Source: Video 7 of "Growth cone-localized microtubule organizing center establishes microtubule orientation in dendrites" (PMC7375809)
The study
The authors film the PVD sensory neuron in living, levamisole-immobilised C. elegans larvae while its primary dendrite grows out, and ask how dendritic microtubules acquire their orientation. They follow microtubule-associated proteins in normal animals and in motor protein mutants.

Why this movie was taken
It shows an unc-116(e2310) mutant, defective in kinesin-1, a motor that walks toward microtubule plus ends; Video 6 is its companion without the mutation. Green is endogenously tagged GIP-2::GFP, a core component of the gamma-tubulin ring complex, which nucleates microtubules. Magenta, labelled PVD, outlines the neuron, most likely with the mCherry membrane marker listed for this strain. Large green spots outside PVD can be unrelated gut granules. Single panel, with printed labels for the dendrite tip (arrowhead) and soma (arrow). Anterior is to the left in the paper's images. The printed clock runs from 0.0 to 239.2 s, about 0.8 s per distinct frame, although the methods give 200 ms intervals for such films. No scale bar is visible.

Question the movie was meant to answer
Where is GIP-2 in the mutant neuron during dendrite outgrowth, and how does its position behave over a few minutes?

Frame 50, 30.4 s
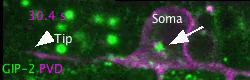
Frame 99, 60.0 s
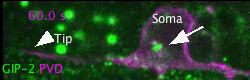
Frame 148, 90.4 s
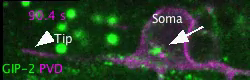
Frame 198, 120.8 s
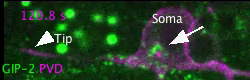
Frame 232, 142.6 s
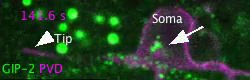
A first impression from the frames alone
A fine membrane strand detaches from the soma and its segment slides outward rather than retracting. Seen: a thin membrane-marked strand joins the anterior soma edge at about 75-82 s. Its soma end comes free, and the short remaining segment lies progressively farther anterior at 88.8, 90.4 and 96.0 s before it is lost. No evident GIP-2. Inference: this could be membrane travelling along a thin existing process, a released cytoneme-like fragment, or uptake by a neighbouring cell. A retracting filopodium should move toward the soma. Whether impaired kinesin-1 matters is unknown.

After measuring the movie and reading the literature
Membrane strand appears to leave neuron's cell body
In one developing worm neuron filmed in a single optical plane, a hair-like membrane strand a few micrometres long appears at the cell body, seems to come away at its base, and its visible part shifts outward for about 15-20 seconds until it is lost; whether it was truly cut free was not tested.

What could not be tested comes first. There is one strand, in one cell and one optical plane, with no z-stack, no label on neighbouring cells and no wild-type soma movie. True severing is therefore inferred.

The observation itself holds. A fine magenta strand joins the anterior edge of the PVD soma, away from the primary dendrite, and its soma end later moves outward. It begins earlier than the first reader said: a bright patch forms on the edge from about 62 s and a faint strand follows from about 67 s. At 84-86 s the base separates, leaving an empty gap. The rear end then moves anteriorly at 1.3-1.5 px/s until about 100 s, roughly 0.16-0.19 um/s by the scale bar of Figure 4G. No GIP-2 is detected on it. Granules are stationary, there is no focus jump then, and repeated frames were removed. Figure 4G shows the strand in one of nine panels, at 80 s, with a bare edge at 100 s and no comment in its legend.

The leading reading is a short-lived soma protrusion that lost its base. In its favour, the rear edge is sharp and summed signal does not fall while the rear moves 12-17 px. No strand is visible on that line before or after, though a very thin thread could be missed. Against it, signal falls by more than half after 93 s, the front end is diffuse, and the end point is hidden among granules.

The main rival is an attached filopodium swinging out of the single plane. I refitted the motion to test this. Near hinges fit worse, but hinges 80-120 px away fit as well as steady motion, so kinetics do not decide. Elastic recoil also fits, so "sliding outward" needs no carrier: a protrusion stuck at its tip would shorten away from the soma too. Another unc-86-positive cell could own the strand.

The same search over the whole of Video 8, the only other membrane-marked soma movie opened, found no such strand; in Video 7 it recovers this event and no second one. Videos 5 and 6 cannot test it. Nothing links it to kinesin-1.

The nearest paper opened describes exophers leaving adult touch neurons on a thin tube. Tip abscission, filopodia-derived vesicles and airinemes are also related. What remains new is one apparent base release of a bare protrusion from a developing PVD soma. A fast z-stack with an epidermal label would decide it.

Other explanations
1) Still-attached filopodium whose base swings or slides out of the single plane, so that its in-focus part moves outward (about 0.35). For: one z section was taken for this type of film; the front end fades; with free fitting, a hinge 80 or 120 px away fits as well as a line (SSE 22.3 and 19.8 against 20.3), correcting my earlier bounded fit. Against: near hinges of 30-50 px fit worse (SSE 95, 51, 35); the good fits need tilting to start 36-62 s before release and a hinge 10-15 um off, about where no strand was seen; the rear end stays sharp. Not excluded.

2) Neurite or debris of another cell labelled by the unc-86 promoter (about 0.12). For: the marker is Punc-86::mCherry::PLCdeltaPH, and unc-86 is expressed in other neurons (established knowledge). Against: it meets the PVD edge at a bright patch and leaves from there.

3) Membrane travelling along a thin persistent process (about 0.05). Against: nothing visible on the line for 58 s before or 55 s after. A sub-resolution thread could be missed.

4) Drift, splice, compression or bleed-through (about 0.03). Against: stable granules, no matching green signal, strand also in the published figure.

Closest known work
Nearest, PMC10023159 (opened): a C. elegans exopher moves away from an adult touch-neuron soma on a thin nanotube that is later lost. Same: soma membrane leaves and the connection breaks. Differs: large vesicle, adult, vesicle fate followed over hours; here a bare strand on a developing PVD soma over about 20 s. What would be left as new is only this: one apparent base release of a bare protrusion from a PVD soma.

PMC11217292 (opened): C. elegans neurites pinch off OSM-3CA puncta into glia. Same: neuronal membrane abscission on film. Differs: puncta at neurite tips, hyperactive ciliary kinesin.

PMC11257967 (opened): review of filopodia-derived vesicles; pulling on protrusions is suggested as a force for tip scission. Same: shedding from thin protrusions. Differs: tip scission, not base release.

PMC7479939 (opened): macrophages drag airineme vesicles in zebrafish, and vesicles can detach from filaments. Same: pulling by another cell. Differs: long filament with a tip vesicle, different animal; no puller is seen here.

PMC8448080 (listing only): review of vesicle shedding from protrusions. PMC8290545 (listing only): PVD branching time-lapse; not checked for base release.

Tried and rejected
Drift or focus jump at the event, green bleed-through, a visible persistent process and duplicated frames were rejected. Kinetics as a test of release against tilt was tried and dropped: my first bounded fit made an 80-px hinge look poor (SSE 129), but free fitting gave 22.3, equal to a line. Front-end speed was dropped because granule bleed-through limits it. The noise estimate from parallel paths was contaminated by granules, so row profiles were used. The residual search also flags the moving dendrite tip, cell edges and bright debris, and it masks the cells, granules and text, so events there would be missed.

